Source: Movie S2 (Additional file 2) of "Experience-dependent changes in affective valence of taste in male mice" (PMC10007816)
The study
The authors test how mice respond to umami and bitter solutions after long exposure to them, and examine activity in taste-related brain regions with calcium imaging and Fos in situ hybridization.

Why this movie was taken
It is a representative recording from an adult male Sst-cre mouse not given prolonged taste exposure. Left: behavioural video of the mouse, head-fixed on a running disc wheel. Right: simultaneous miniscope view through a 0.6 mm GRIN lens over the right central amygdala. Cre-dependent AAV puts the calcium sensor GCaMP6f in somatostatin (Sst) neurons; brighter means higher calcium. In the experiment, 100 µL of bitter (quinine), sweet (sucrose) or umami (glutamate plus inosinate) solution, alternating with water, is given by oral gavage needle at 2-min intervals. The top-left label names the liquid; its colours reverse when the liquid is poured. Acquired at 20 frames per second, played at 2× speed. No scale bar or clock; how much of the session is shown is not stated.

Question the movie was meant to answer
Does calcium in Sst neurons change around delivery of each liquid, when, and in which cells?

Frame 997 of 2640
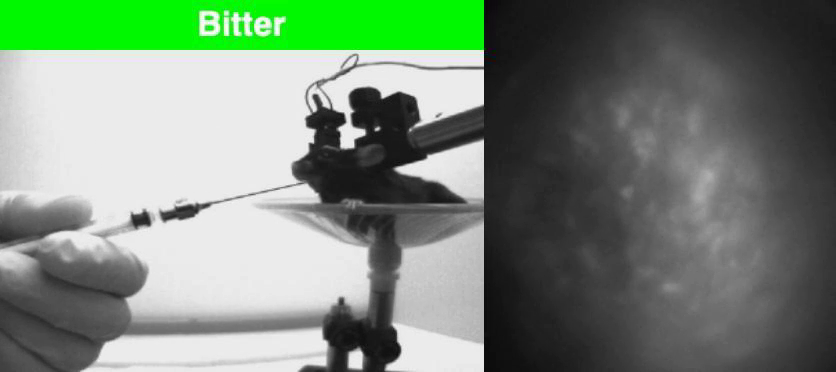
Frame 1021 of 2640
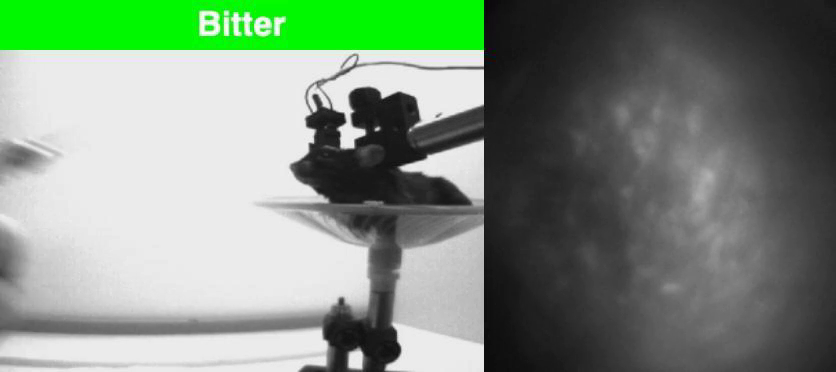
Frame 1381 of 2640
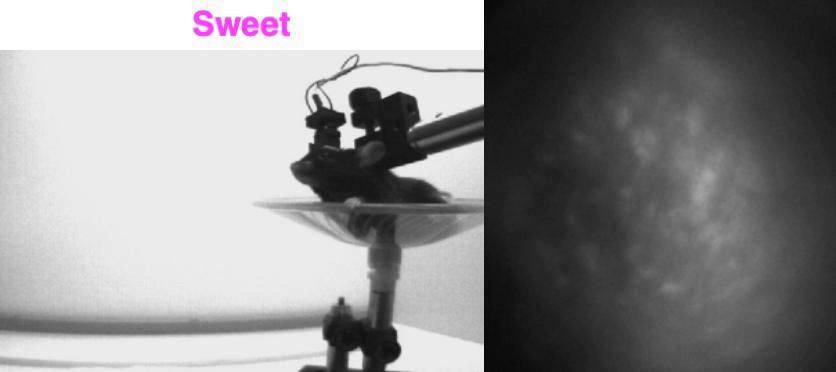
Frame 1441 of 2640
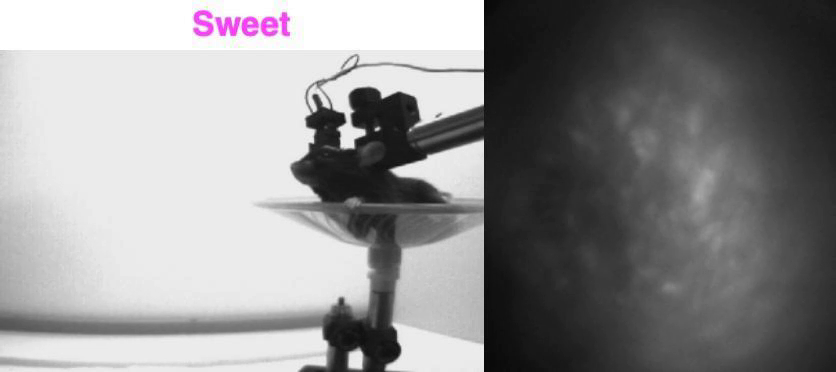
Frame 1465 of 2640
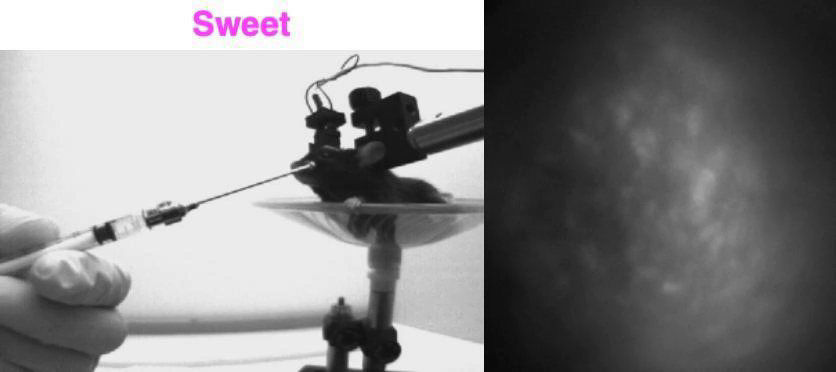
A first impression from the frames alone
The quinine response peaks after delivery and recurs as repeated bursts. Seen: several seconds after withdrawal the small cell roughly doubles its brightness, its processes light up, and many cells burst together. It then bursts twice more while the others mostly fade. The mouse is nearly still at the first burst. The response is therefore not a simple decay from the pour. Inference: lingering quinine, gaping or swallowing bouts, a visceral signal or recurrent circuit activity could re-excite the cell.

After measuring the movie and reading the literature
Bitter-driven amygdala cell flares again after delivery
In one trial in one mouse, an amygdala neuron that began responding as quinine was poured flared most strongly after the syringe had gone, alongside up to 8 other of 41 detected cells, and then flared twice more.

First, the limits. This is one quinine trial in one Sst-cre mouse. Repeat trials, swallowing or gaping records and gastric-only delivery are not available, so no cause can be tested.

What is seen is real. One small neuron is flat before delivery, rises by 15 frames after the label with the needle still in place, and holds a moderate plateau. After the syringe leaves it nearly subsides, then reaches its maximum at frame 1091, about twice its resting brightness, with fine processes visible. It flares again at 1146 and 1211. After water, sweet and umami it stays at baseline. Drift, saturation and splicing do not explain this, although a compression seam and a whole-image step near the burst are present.

Other cells join in: 9 of 41 are above threshold together at frame 1086. Shifting each cell independently rarely gives so many (p=0.003; p=0.004 without the small cell). Peaks nevertheless spread over frames 1081-1136. This clustering went against my first idea of independent bursting, so I now favour two overlapping processes: a raised state in the quinine-responsive cell and a brief shared drive.

The shared drive is not clearly about bitterness. A late cluster of 7 of 41 cells follows sweet (p=0.006), though none follows water or umami. Rebursting occurs after bitter, sweet and umami in both movies and in 0 of 16 cells responding after water, with no significant excess for bitter (p=0.27). The upper-left cell also flared before the needle appeared. Only 2 of 5 early responders had their maximum in the late-burst period, and in the Prkcd movie the bitter response peaks early.

The burst begins as the mouse stops moving. Cell number rises at movement ends in the Sst movie (9 offsets, p=0.007), but this fails without the bitter clip and at a lower threshold. The Prkcd field signal goes the other way, and no movement end precedes the 1211 burst closely. I do not claim the link.

The paper's average bitter response peaks at about two seconds and declines, so a late peak is not typical. Its single-trial rasters already show broken activity lasting 30 s on all three quinine trials. Fig. S3 shows only lens positions. Slow, persistent bitter responses in parabrachial neurons and a quinine off-response in taste cells are known. What remains new is narrow: one late, clustered burst that the passages I read do not describe.

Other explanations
1) The whole late response is a quinine-specific re-excitation: lingering taste, off-response or recurrent activity (0.2). For: small cell active only after quinine; strongest cluster is in that clip. Against: sweet has a late cluster; Prkcd bitter peaks early; the paper's average Sst bitter response peaks at about 2 s.
2) Independent irregular bursting of persistent cells, late by chance (0.12). For: rebursting is common in both movies; peaks are staggered. Against: clustering test p=0.003, and 0.004 without the small cell.
3) The shared drive is the end of a movement bout (0.1 on its own). For: 9 offsets in the Sst movie, p=0.007; bitter cluster starts as movement ends. Against: without the bitter clip p=0.06-0.18; with the lower threshold p=0.16-0.21; Prkcd 4 offsets, p=0.11 for cell number, and its whole-field signal falls at offsets (p=0.002 in the opposite direction); the f1211 burst has no nearby offset; the sweet cluster rises at +175, before the measured offset at +185.
4) Visceral signal from swallowed quinine (0.05). No gastric-only control. It cannot explain the f936 rise.
5) Focus, motion or compression artefact (0.03). For: compression seam and a whole-image step at f1081. Against: cell-shaped change with processes, shifts 0.2 px or less, graded decay over many frames.

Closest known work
Nearest: PMC10007816 (source, opened). Same experiment; persistence and broken activity are plotted. Left as new: one late maximum and its cluster of 9 of 41 cells on a single trial.
PMC3790754 (opened, passages): rat parabrachial, acute preparation; bitter-best neurons take seconds to peak to quinine and persist, with one bursting example (to cycloheximide). Differs: upstream nucleus, flowing stimulus, no late clustered burst after delivery in the passages read.
PMC10017821 (opened, passages): PKD2L1 off-response after quinine washout in mouse Type III taste cells, with aftertaste behaviour. Same: signal after removal. Differs: taste cells.
PMC13616905 (opened, passages): two-photon imaging of DRD1/DRD2 medial CeA cells with quinine and sucrose. Differs: cell classes; no late recurrent bursts in the passages read.
PMC12475432 (opened, passages): gustatory thalamus CCK cells respond to water, sucrose and quinine. Differs: region.
Abstract only: PMC13005817 (Fos in medial CeA after intra-oral quinine and sucrose), PMC6625792 (sudden gustatory cortex ensemble transitions before gaping), PMC11033178 (lick-entrained CeA activity in rats).

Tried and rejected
Movement drives the small cell: its signal is negatively related to trunk (r -0.32) and jaw motion (r -0.42) after the pour. However, the whole-field signal follows trunk motion (r 0.82), so field brightness was not used as evidence of taste.
Movement-offset locking as a rule: depends on threshold and on the bitter clip, not reproduced in Prkcd, whose field signal goes the other way.
Purely independent bursting: disfavoured by the shift test, p=0.003.
Quinine-only rebursting: not supported, Sst bitter against sweet plus umami p=0.27.
Face micro-movement at f1211: no distinct event found; no positive control for a swallow was available, so this null counts for little.
Splice, saturation and drift: not found.
Limits: cells were detected from their maxima across clips, without CNMF-E demixing; late-cluster p values are uncorrected over eight clips.

